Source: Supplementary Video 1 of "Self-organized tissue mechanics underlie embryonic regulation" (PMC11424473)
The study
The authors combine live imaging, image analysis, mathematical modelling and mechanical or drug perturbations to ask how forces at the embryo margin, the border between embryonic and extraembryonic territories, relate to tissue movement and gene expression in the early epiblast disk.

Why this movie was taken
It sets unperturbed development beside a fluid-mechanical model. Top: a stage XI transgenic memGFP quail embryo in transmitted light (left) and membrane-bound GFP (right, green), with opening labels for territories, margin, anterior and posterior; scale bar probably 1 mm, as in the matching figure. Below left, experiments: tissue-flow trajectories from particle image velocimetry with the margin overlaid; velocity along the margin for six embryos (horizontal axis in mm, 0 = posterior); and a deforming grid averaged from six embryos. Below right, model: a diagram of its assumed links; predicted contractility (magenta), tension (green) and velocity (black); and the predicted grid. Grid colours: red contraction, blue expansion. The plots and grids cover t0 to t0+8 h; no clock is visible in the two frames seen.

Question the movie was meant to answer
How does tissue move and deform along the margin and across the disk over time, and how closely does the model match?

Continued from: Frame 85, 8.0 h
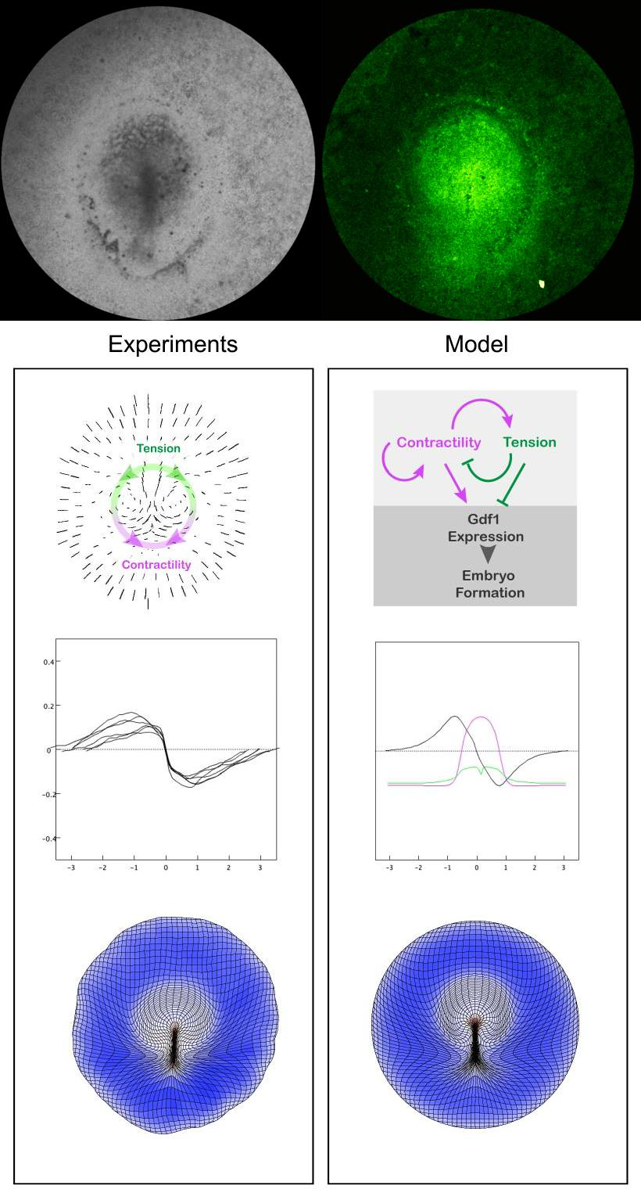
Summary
The posterior margin works as a contractile motor: it shortens while the anterior margin stretches, pulling epiblast toward the posterior midline. Actomyosin cables are known to generate this force; they are not imaged here, but in the paper's drug video an embryo given the Rho-kinase inhibitor H1152 shows almost no such convergence. Convergence is already present at 0 h and paired vortices are visible by 2.7 h. The fastest margins peak near 0.28 at about 3.7 h, then slow to about 0.17 by 8 h (units unlabelled, probably mm/h, since tissue in the filmed embryo reaches about 0.2 mm/h). Sustained flow converts the round disk into an axis: faint contraction covers the embryonic territory until about 3.7 h, then gives way to a posterior midline knot by 4.8 h and a long, thin rod by 6.7-8.0 h, while extraembryonic tissue expands around it. By the end net contraction is confined to the rod, so the rest mostly rearranges, probably through cell intercalation.

The filmed embryo starts late. Its edge draws in until about 2.8 h, losing roughly a tenth of its area, and its tissue barely flows; paired rotation and rapid spreading both begin at about 3 h, and the edge leaves the imaging field by 7.7 h. Its memGFP-bright territory changes from about 2.0 by 1.7 mm at 4.8 h to 2.4 by 1.6 mm at 8 h with little change in area. A dark midline band, probably the early primitive streak, condenses from about 6 h and narrows to 8 h.

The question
The movie answers the kinematic question clearly: margin tissue converges posteriorly and stretches anteriorly, while the disk rotates, narrows into a midline axis and expands peripherally (1.6, 2.7, 4.8 and 8.0 h). It answers the model comparison only partly. The model captures the flow's shape and approximate speed, peripheral expansion (both grids grow about 2.4-2.5-fold) and the final rod. It slows too late, speeding up slightly to about 6 h while the embryos decelerate. It also largely lacks the early spread-out contraction, forms two lobes at 4.8 h where embryos form one knot, and keeps a broader reversal at the posterior pole (6.7-8.0 h). No error measure is shown, and measured contractility and tension are absent, so the match supports the proposed feedback without proving it. Gdf1 control is untested here.

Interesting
First, the six margins' velocity reversal becomes almost step-like, beyond the model's prediction. Shortening may concentrate where cells leave the margin for the streak. I am confident of the pattern, not the cause; tracking cells at the posterior pole and imaging active myosin would test it.

Second, the measured margin profiles span slightly more length by 8 h despite posterior shortening. If they cover the whole margin, anterior stretching offsets contraction, perhaps by recruiting cells, dividing or elongating them. I am moderately sure; segmenting cells along the margin and counting divisions would tell.

Third, the filmed embryo's edge detached and retracted, and its vortices appeared only as the edge began to spread again, yet it still formed a midline band. In chick, embryos whose spreading is blocked still gastrulate [PMC12137940], so axis formation can tolerate irregular edge traction; whether losing the edge delays the flow is unknown. Confidence is low, since this is one embryo and both could recover together from handling. Releasing the edge at set times while measuring margin velocity and streak timing would test this.

